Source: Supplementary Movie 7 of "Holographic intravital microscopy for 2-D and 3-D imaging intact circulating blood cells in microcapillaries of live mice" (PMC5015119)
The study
The authors use label-free holographic (quantitative phase) microscopy to image blood cells circulating in microcapillaries of the mesentery of living, anaesthetised BALB/c mice, in 2-D and 3-D, and to measure cell properties and blood flow.

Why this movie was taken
It is part of the 3-D imaging of individual red blood cells flowing through a microcapillary. No dye or label is used. A single panel shows one x-y cross-sectional slice of the 3-D refractive index map, reconstructed from holograms taken at 10 illumination angles (10 ms per scan cycle). Colour gives refractive index, from white (about 1.335, near the surrounding medium) through yellow and red to black (1.42). Stationary signal from surrounding fat tissue is subtracted, so moving objects are what should remain. The printed clock runs from 0.01 to 1 s. Scale bar 5 µm; field of view 30.6 × 32.9 µm.

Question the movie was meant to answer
What shape do individual red blood cells have in cross-section as they travel through a capillary in a live animal, and how is refractive index distributed within them?

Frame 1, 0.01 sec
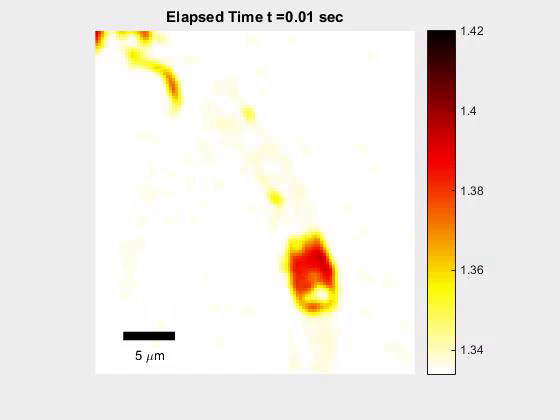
A mesenteric capillary is carrying red blood cells, and the one fully in view has been squeezed to fit a tube narrower than or close to its own resting diameter. Mouse red cells are known to be biconcave discs about 6 µm across at rest. They have no nucleus, only a concentrated haemoglobin solution inside a spectrin-supported membrane, and their excess surface area lets them bend and stretch without bursting. Haemoglobin raises refractive index roughly in proportion to its concentration, so this unlabelled map shows where each slice cuts through haemoglobin-filled cytoplasm; resting BALB/c red cells have been measured at about 1.39 (PMC4650620). The movie tests what shape flow and confinement impose on these cells in a live animal.

At this moment one red cell lies lengthwise along the capillary, about 7 µm long and 4–5 µm wide. The slice alone cannot say whether it is drawn out like a cigar or is a curled disc cut edge-on. Its cytoplasm reads about 1.38–1.39, but near one end a pocket close to the medium's index is bounded by a thin rim. This is probably plasma in a dimple or folded concavity cut by the slice. A faint trail marks the vessel's path beyond the cell, and part of another high-index body, probably a second red cell, is cut off by the far edge of the view. The thin curved body on the inner side of the vessel may be a red cell cut near its edge, or wall or residual tissue signal; the small spots could be platelets or wall residue. One frame cannot give flow direction.

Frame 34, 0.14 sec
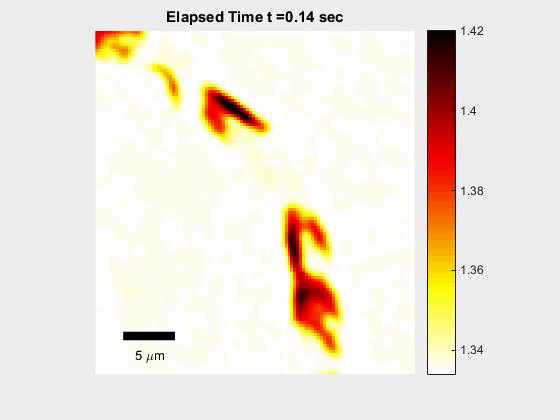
Flow now shows its direction: red cells enter beside where the first cell began and travel toward the thin curved body. The second cell covers roughly 22 µm in 0.09 s, about 250 µm/s. The first, which raced ahead at about 350–500 µm/s in its first 30 ms, drops to little over 100 µm/s as it reaches the curved body. The whole column slows somewhat over this time, but the second cell is still moving at 200–300 µm/s, so something local also holds the first one back. A full 3-D outline of this capillary in the same study shows one unbranched tube that deepens toward this end, so a local widening is the likely reason. The curved body keeps the same place and shape before and after the first cell slides over it, so it is probably wall-associated or residual tissue signal, not a red cell.

Each cell leads with a closed, rounded or pointed end and trails an open concavity, which supports reading the first cell's pocket as plasma in a fold. The second cell is an asymmetric slipper whose longer limb stays on the outside of the curve, so it is carried without tumbling. Plasma shear and wall drag probably hold the membrane in this shape. Its long limb reads above 1.41, perhaps denser haemoglobin, though slice angle also affects this. Two more cells follow nearly touching, probably because the front one is slower.

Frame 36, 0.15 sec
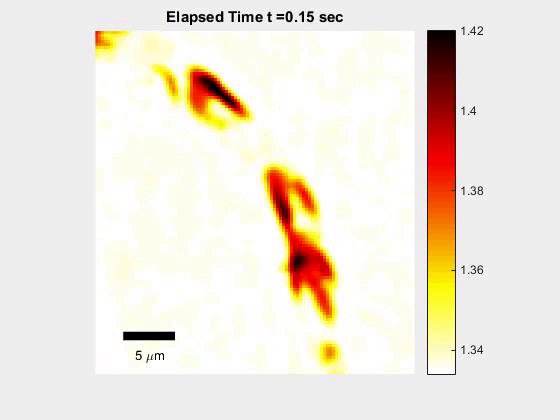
The red-cell file is bunching up: the trailing pair advances about 3.5–4 µm in 10 ms (roughly 350 µm/s), while the slipper ahead covers just over 2 µm, so the plasma gap between them shrinks from nearly 8 to about 5 µm. The cell at the exit appears slower still. In an unbranched tube of constant width, volume flow would keep speeds similar. The study's 3-D outline of this capillary shows no branch but a lumen that grows deeper out of the slice toward the exit, so blood probably slows there because the same flow fills a larger cross-section.

The front cell of the pair turns with the vessel, yet keeps its two limbs and rear-facing plasma pocket, so it is carried around the bend without tumbling. Its long limb lies on the inside of the curve, opposite to the slipper ahead, so curvature alone does not set the asymmetry. The cell behind now shows a notched rear, through deformation or a changed slice. A roughly 2 µm body follows, perhaps a platelet or another cell's edge.

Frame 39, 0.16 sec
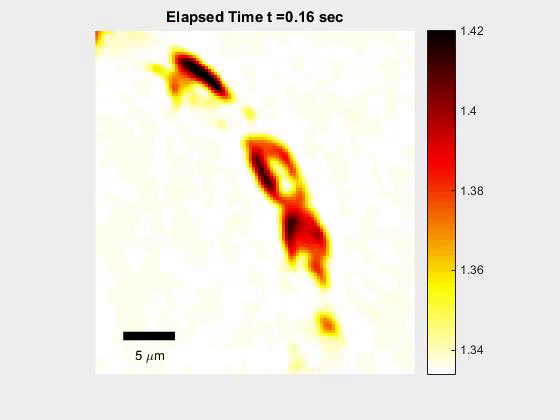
The red-cell file keeps compressing. The trailing pair again advances about 3.5 µm in 10 ms while the slipper covers about 2.3 µm, so the plasma gap between them shrinks from roughly 5 to 4 µm. Viscous plasma in that gap probably transmits pressure between the cells before they touch.

The pair's front cell changes shape as it travels: its pointed, lopsided front becomes a broad cap joining both limbs, and its plasma pocket now looks almost enclosed. Bending membrane could do this, as could a slice through a different level of a cup. The pocket's rear is closed by signal merging with the follower, so contact or limited resolution may create that seal. The follower keeps its notched rear, making a lasting concavity more likely than a one-frame slicing effect.

The slipper's short limb fades beside the stationary curved body while its long limb stays above 1.41, probably because the cell tilts relative to the slice. The small body advances only about 2.8 µm and falls behind, as a platelet in slower plasma near the wall might.

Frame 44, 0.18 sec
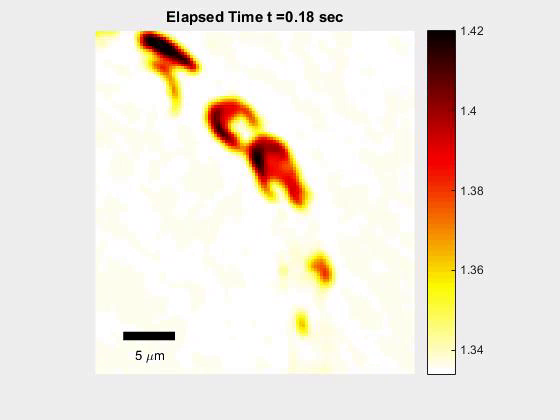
The leading cell of the pair has become a compact cup, probably because it is slowed from ahead while the follower presses from behind. Over 20 ms the follower's front advances about 7 µm, the leading cell about 6 µm and the slipper about 4 µm. The leading cell shortens from roughly 8 to 5.5 µm, passing through an uneven, two-pointed front before rounding up. Red-cell volume changes little on this timescale, so the cell must have spread out of the slice, or rotated within it.

Its plasma pocket now opens rearward beside the follower's rounded front, so the earlier closure was temporary, and a cup fits better than a sealed cavity. The follower keeps its forked rear. The gap to the slipper has nearly stopped shrinking, at about 3.5 µm, as a plasma cushion would predict.

The small body falls further behind at about 265 µm/s. A second moves still more slowly on the inner side of the bend; both may be platelets in slower plasma.

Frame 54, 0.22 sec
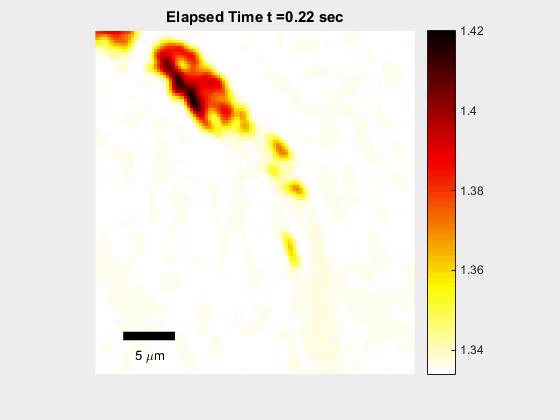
The whole column of blood checks, then moves on more slowly than before, while the red-cell train packs together. In the first 10 ms the pair, the slipper ahead and the small body upstream all drop together, the pair from about 350 to near 120 µm/s. Over the next 30 ms the pair recovers only to about 200–250 µm/s. A dip shared this far upstream suggests a brief fall in driving pressure or rise in resistance ahead, added to the slowing at the wider exit.

The slipper passes out of view. Behind it, the leading cup's plasma pocket shrinks from nearly 3 to about 1 µm as the follower closes in, and the pair shortens from about 13 to 10 µm. The follower keeps a forked rear, but its outer limb thins, separates within the slice and fades, probably by tilting out of it; this does not show fragmentation.

The pair now overlies the curved body on the inner wall, which hides it for the moment, so this frame cannot tell whether the body is fixed. Several small bodies follow in a string, perhaps platelets or the edges of red cells outside the slice.

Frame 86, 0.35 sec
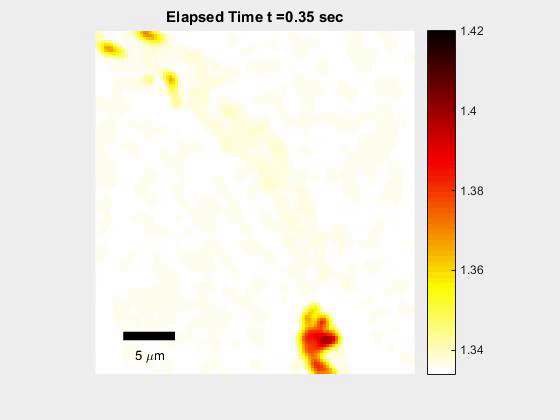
The capillary switches from a packed red-cell train to a gap of plasma, and its flow seems almost to pause before a new red cell arrives. Small bodies behind the pair travel at about 250 µm/s at 0.24 s but only about 130 µm/s by 0.27 s; from 0.28 to 0.30 s bodies spread along both sides of the lumen hold their places. A near standstill of the column would do this, as would wall-associated bodies that the stream passes by, and background mottle in the surrounding tissue also rises and then drops, so their appearance and fading may be partly optical. By 0.33 s the lumen upstream of the bend is a faint, continuous band only slightly above background, probably from plasma protein. Such uneven spacing is typical of microvessels, where slow cells gather followers and leave gaps behind them.

Flow is restored by 0.33–0.35 s, when the incoming cell advances about 5.5–6 µm in 20 ms, nearly 300 µm/s. Its front is lobed, with a deep notch on one side, unlike the earlier rounded caps; it may be folding or tilted, and its rear is still at the edge of the view.

The curved body reappears in its old place on the inner wall once the train has passed, so it is probably fixed wall or tissue signal. At 0.33 s extra material stretches it downstream; a piece then moves off with the restarting flow and the original part stays, so small bodies may linger against this wall.

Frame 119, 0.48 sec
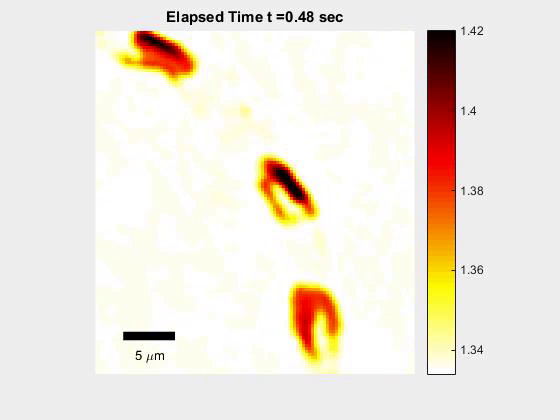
The capillary goes back to carrying red cells in single file, now spaced by plasma. The lobed cell sharpens into a slipper with a rear-facing plasma pocket, travels at roughly 300 µm/s through the bend, then slows below 200 µm/s near the exit. The next cell still moves at about 330 µm/s, so their gap shrinks from about 14 to 11 µm. Slowing again in the same place, while the cell behind keeps its pace, fits the deepening of the lumen there.

The second slipper also enters with a split front, and its limbs appear separate before joining, as expected if each cell tilts into the slice. Both slippers' outer limbs exceed 1.41, but the third cell's heavier limb lies on the inside at about 1.39, so the bend does not dictate the asymmetry. At the exit, the first cell's rear looks blunt and its notch faces forward: it may be turning over, or the slice may have changed.

The curved body on the inner wall fades to a faint trace by 0.39 s but the trace keeps its place, so its strength varies while its position does not. A wall structure drifting in and out of the slice, or material coming and going on the wall, could do this.

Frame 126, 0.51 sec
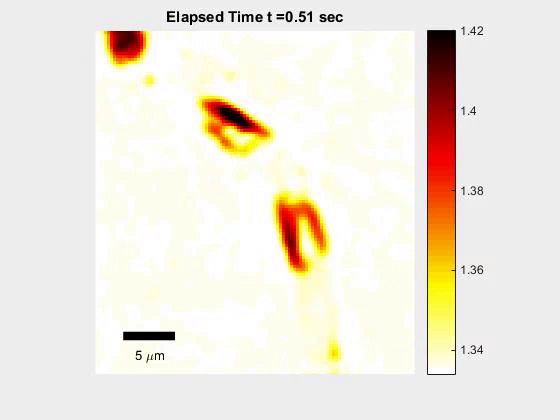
The red-cell file is bunching up again because the front cell is slowest. Its rear advances about 5 µm in 30 ms, while the second slipper and the third cell each travel about 8 µm or slightly more. The plasma gap behind the front cell therefore shrinks from about 11 to 7.5 µm, while the next gap narrows only slightly. This fits slowing near the exit better than a loss of flow everywhere.

The front cell changes from a blunt wedge to a rounded loop around lower-index space, then to a compact body about 4 µm wide, of which the edge of the view already cuts off a part. Haemoglobin cannot refill a cell in milliseconds, so the cell is probably turning or moving through the slice.

The second slipper keeps its dense outer limb around the bend, while its thin limb separates at the front and later rejoins, again suggesting a tilted cup. The third cell narrows slightly and develops a notched front, but its heavier limb stays inside. Neither follower tumbles. A small body, possibly a platelet, enters behind them near the lumen's outer edge.

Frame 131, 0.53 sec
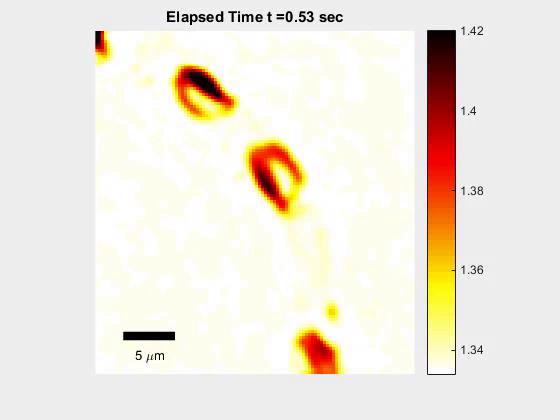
The whole blood column is slowing, and both followers in view reshape as it does. In the second 10 ms the exiting cell, the second slipper, the third cell and the small upstream body each advance less than in the first: the slipper drops from about 2.4 to 1.9 µm, the third cell from about 3.4 to 2.8 µm, and the small body from about 2.3 to 1.6 µm. My last note favoured slowing near the exit alone; this upstream slowing suggests a shared drop in driving pressure or rise in resistance as well.

Spacing still tightens locally: the gap ahead of the slipper holds near 7 µm, while the one behind it shrinks from about 6 to 4.5 µm.

Both followers lose their notched fronts and form smooth, closed caps around the plasma pocket, while shortening by roughly 1 µm. Membrane relaxing under weaker shear could do this, as could a changing slice angle. Each keeps its heavier limb on its original side, so neither tumbles. A fourth red cell enters behind the small body, with no pocket visible yet.

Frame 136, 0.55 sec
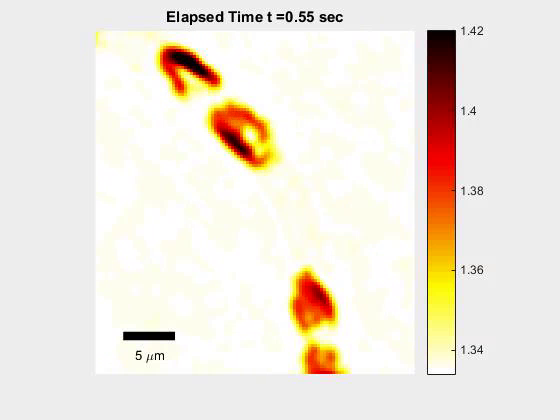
The red-cell file packs at the exit because its leader is held back while the cells behind keep coming. The first cell has left. The slipper advances only about 2.5 µm in 20 ms (about 125 µm/s), against roughly 5 µm for the third cell and 6 µm for the fourth, so the plasma gap behind the slipper shrinks from about 4.5 to under 2 µm. The third and fourth cells keep a steady pace, so the shared slowing in my last note did not continue; the wider lumen near the exit now explains more.

The slipper's short limb splays away from the long one, opening its pocket toward the follower. The third cell's pocket shrinks from a long slot to a small rear hole as its front fills in, perhaps as the membrane refolds or the slice moves off the cup's axis. Both keep their heavier limb on the same side, so neither tumbles.

The fourth cell is a tapered wedge without a clear pocket, probably cut off-centre. A fifth follows about 1–2 µm behind, starting another train.

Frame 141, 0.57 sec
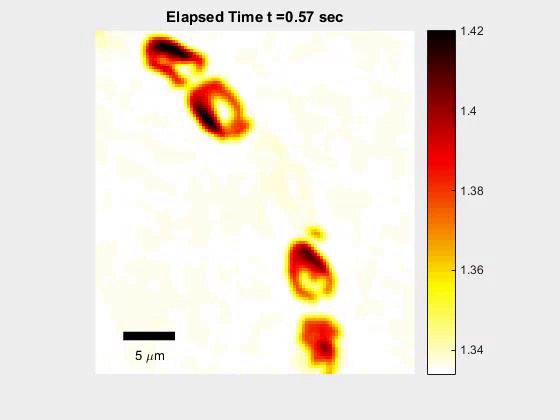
The whole red-cell column slows again, so I was too quick to drop shared slowing in my last note. Over 20 ms the slipper advances about 1.9 µm, the third cell about 3.3 µm and the fourth and fifth about 2.5–3 µm, with smaller steps in the second half for all four. Fluctuating driving pressure or downstream resistance probably adds to the local hold-up near the exit, where the plasma gap behind the slipper falls from about 2 µm to under 1 µm.

The third cell's small pocket opens into an oval, near-background space inside a complete ring, so the slice probably now crosses the cup's rim or dimple. Its inner side stays denser. The fourth cell, previously a solid wedge, reveals a rear pocket behind a dense cap, supporting an off-centre cut earlier.

A small body appears just ahead of the fourth cell and keeps pace with it, possibly the earlier presumed platelet returning to the slice.

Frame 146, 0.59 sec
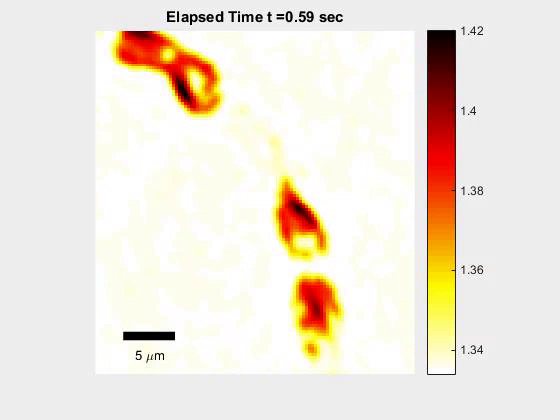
The red-cell column speeds up again, so the shared slowing in my last note was brief. The third and fourth cells advance about 1.5 µm in the first 10 ms and 2–2.5 µm in the second, while the fifth moves more steadily, about 4 µm overall. The slipper also picks up pace as it begins to leave the view. This rise and fall in speed fits fluctuating driving pressure or downstream resistance.

The third cell closes on the slipper until their signals merge. A low-index spot about 1 µm wide remains between them, probably plasma trapped in the slipper's rear pocket; resolution cannot distinguish contact from a very thin film.

The fourth cell's rounded cap becomes a tapered tip, lengthening the cell from about 6 to 8 µm while its rear pocket persists. Stronger flow could stretch it, or the slice may now include more of its front. The small body ahead disappears, perhaps leaving the slice or merging with that tip.

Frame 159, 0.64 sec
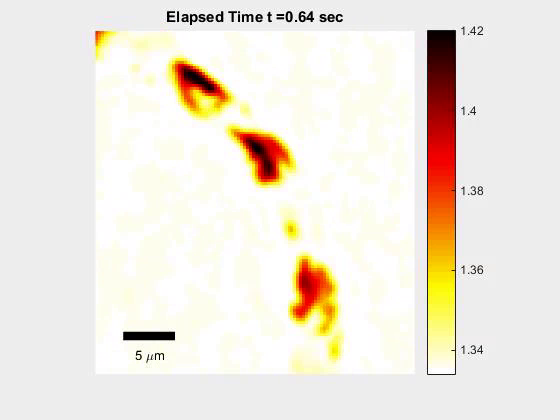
The capillary moves its blood column briskly again, and three successive red cells share nearly the same speed. The fourth and fifth each travel about 15–16 µm in 50 ms (roughly 315 µm/s), with 2–3 µm of plasma between them, and a sixth enters at a similar pace. The third cell leaves at nearer 250 µm/s, so the gap behind it shrinks from about 10 to 6.5 µm: the exit still slows cells, but less than before.

The fifth cell changes from a blunt block to a pointed wedge with a forked rear, its heavier limb on the inside; the fourth's dense limb stays outside. Neighbouring cells therefore fold oppositely at the same bend. Both dense regions now exceed 1.41, more likely through slice position or tilt than haemoglobin becoming concentrated. The sixth enters with limbs split, as others did, before they join.

The small body behind the fifth covers only about 12 µm and drops back, while the sixth gains on it: behaviour expected of a platelet in slower plasma.

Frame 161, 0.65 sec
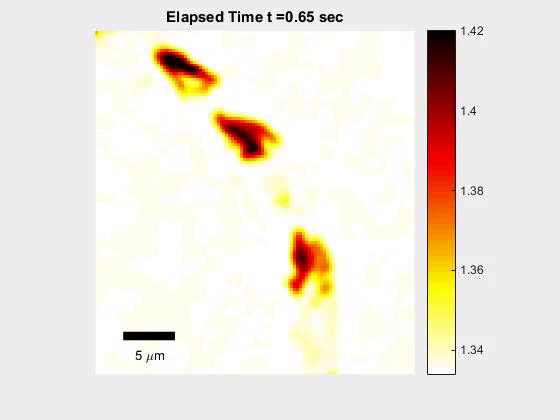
The blood column slows a little, with its red cells still well spaced. In this 10 ms step the fourth and fifth cells advance about 2–2.5 µm and the sixth about 2.6 µm, or roughly 200–260 µm/s, down from about 315. The plasma gap between the fourth and fifth stays near 3 µm, so they are not bunching at the exit.

The fifth cell swings its long axis to follow the bend, keeping its forked rear and dense inner limb, so it is steered rather than tumbled. The fourth cell's thin inner limb weakens and its outline narrows while its outer limb stays above 1.41, probably through tilt out of the slice. The sixth becomes similarly lopsided: its inner limb rises to about 1.40, while its outer limb stays near 1.37 and shortens at the rear.

The fading small body ahead of the sixth advances about 3 µm and is no longer overtaken, so my reading of a platelet in slower plasma is less secure.

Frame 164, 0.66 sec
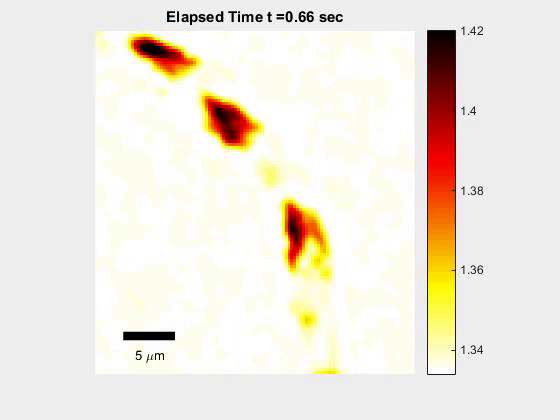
The red-cell column keeps its reduced pace, but spacing now tightens upstream of the bend. Over 10 ms the fourth and fifth cells advance about 2–2.5 µm, holding roughly 3 µm of plasma between them, while the sixth moves nearly 3 µm and narrows the gap ahead of it from about 8 to under 7 µm. The small body in that gap again keeps pace with the sixth and closes on the fifth, further weakening my slow-platelet reading.

The two leading cells lose their plasma spaces as the sixth opens its own. The fourth's inner pocket fills to about 1.38 and the fifth's forked rear becomes a nearly solid kite shape; folding membrane could expel plasma, but tilt or passage through the slice is as likely. The sixth lengthens to about 7 µm and shows a clearer rear slot between a dense inner limb and a thin outer one, consistent with an asymmetric slipper. None tumbles. A faint small body follows it, and another object reaches the upstream edge.

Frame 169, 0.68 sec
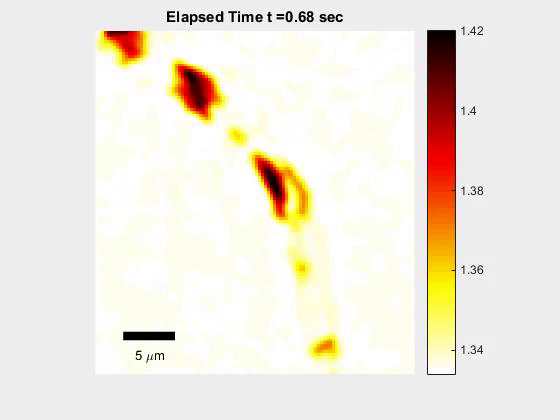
The red-cell column holds its pace, and the sixth cell keeps gaining as its slipper form becomes clearer. Over 20 ms it advances about 5.4 µm, against about 4.3 µm for the fifth, narrowing their plasma gap from roughly 6.5 to 5.7 µm. The fourth leaves with about 3 µm still behind it, so the fourth and fifth do not bunch at the exit.

The sixth cell's dense inner limb stays above 1.41 while its outer limb thins to an arc near 1.37, with a long plasma slot between them and only a weak bridge at the front. The slice probably now crosses deeper into a cup-like fold. The fifth stays solid, with no pocket reopening, and neither cell tumbles.

The small body ahead of the sixth again keeps pace and brightens to about 1.36, probably moving into the slice. The upstream object, near 1.37, advances only about 1.4 µm in the last 10 ms; it may be a platelet or a red cell's edge.

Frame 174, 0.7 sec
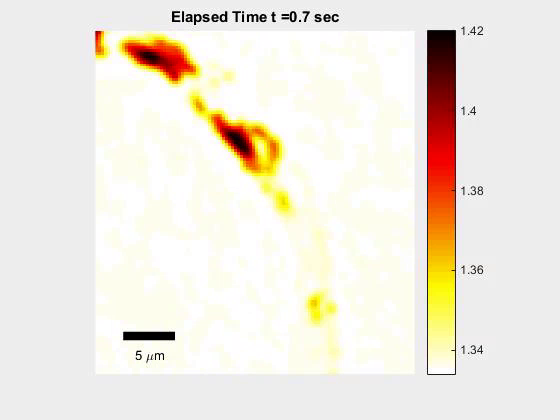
The red-cell file is tightening toward the exit, with the following cells moving a little faster. Over 20 ms the fifth advances about 4.6 µm and the sixth about 5.6 µm, so their plasma gap falls from roughly 5.5 to 4.6 µm. The fifth also closes on the departing fourth, to about 2 µm, so the local hold-up my last note missed has returned.

The fifth turns along the bend, stretches to about 7 µm and regains a shallow rear notch, while a low-index space briefly reappears in the fourth. Slice position or tilt therefore explains their earlier solid look better than lasting plasma expulsion.

The sixth keeps its dense inner limb, but its thin outer limb parts at the front, then rejoins at both ends around a shorter pocket: probably a tilting cup, not a tumble.

The small body behind the sixth gains on it at about 340 µm/s, perhaps in faster mid-lumen plasma. The upstream object trails near 190 µm/s, fading into separate spots, perhaps platelets or a red cell's edge leaving the slice.

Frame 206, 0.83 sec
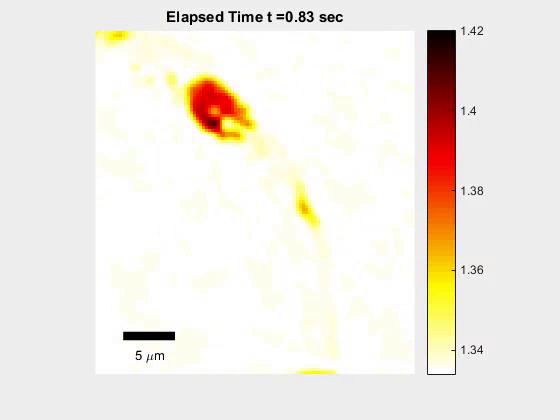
The capillary passes from closely spaced red cells to a roughly 20 µm plasma gap, then carries a lone seventh red cell that speeds up as it rounds the bend. It advances about 4 µm per 20 ms at first, then more than 7 µm, rising from about 180 to 350–380 µm/s. A small body behind it, and small bodies ahead of it near the exit, speed up too, so flow rises in the whole column, through higher driving pressure or lower resistance; the movie does not show which.

The seventh cell is closer to a symmetric parachute, with a domed front and two limbs around a rear plasma pocket. Most of it reads 1.38–1.40. Its front later fills in, its inner side grows denser and the pocket partly closes, but the opening still faces rearward, so it does not tumble.

The small body that had been gaining on the sixth cell reaches its rear at 0.71 s, so their signals join. The sixth then slows from about 250 to below 200 µm/s as it leaves, while its outer limb breaks up within the slice. Pieces behind it lag at under 100 µm/s until the column speeds up: slow platelets or tilted-membrane signal, not proof of fragmentation. At 0.78–0.80 s the curved strip shows again in its old place on the inner wall, joined by passing material, then fades. A new object reaches the upstream edge, perhaps the eighth cell.

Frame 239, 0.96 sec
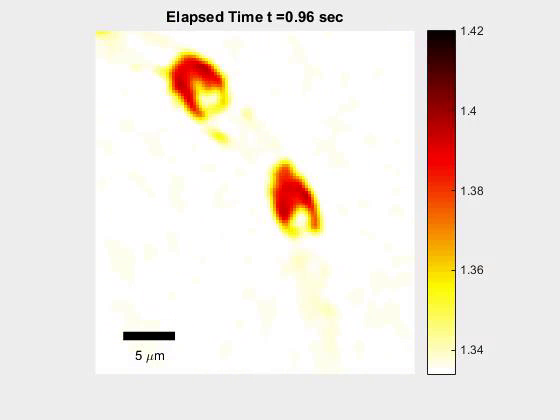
The capillary returns to a steady file of well-spaced red cells, and the upstream object proves to be an eighth red cell. It moves through the bend at about 210 µm/s at first and mostly 240–300 later, well below the 350–380 µm/s the column had just reached, while the seventh slows near the exit from nearly 300 to about 100 µm/s. The drop is therefore partly shared by the whole column, with the wider exit adding most of the seventh cell's delay. A ninth follows slightly faster, narrowing its plasma gap by about 1 µm.

The eighth cell turns from blunt-fronted to a nearly symmetric parachute, briefly splits at the front, then becomes a rounded cup about 1.38–1.40. Its heavier side shifts from outside to inside the bend, so asymmetry can change within one cell, probably through roll or slice position. The ninth, first solid, shows a pointed front and rear pocket. Both openings stay rearward: no tumbling.

One small body catches up with the seventh cell; another keeps pace behind the eighth, perhaps platelets. After the seventh passes, the curved strip shows on the inner wall for about 40 ms, in the same place and shape as at the start of the movie, then fades as the eighth arrives. A fixed wall structure, or material held at one point of the wall, fits this better than part of a passing cell.

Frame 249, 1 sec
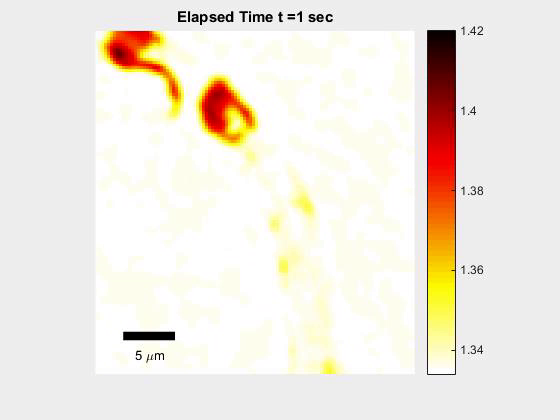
The eighth red cell slides past the inner wall at the exit while the ninth keeps coming. The eighth moves slowly, at about 150 µm/s, and seems to draw out a thin curved tail. But the rear part of that tail never moves: it has the place and curve of the strip seen there between cells since the start, and the first cell showed the same joined figure at 0.11–0.12 s, which parted again and left the strip unchanged. The tail is therefore mostly the wall strip joined to the departing cell within the slice. Only the stretch nearest the cell, about 2–3 µm, can be its own trailing limb, so a cell pulled to 7–9 µm is not shown. A limb dragging over a ridge in the wall remains possible. In other capillaries, endothelial nuclei can protrude into the lumen and raise local flow resistance (PMC10503221); whether the strip is such a bulge is a guess.

The ninth slows from about 320 to 190–260 µm/s, and its tip comes close to the wall strip, while about 6 µm of plasma still separates it from the body of the eighth cell. It shortens by about 1 µm and a thin rim nearly closes its rear pocket, without tumbling. Behind it, one small body flows at nearly 300 µm/s on the outer side. Fainter bodies on the inner side appear only at the end, too briefly for their motion to be judged.

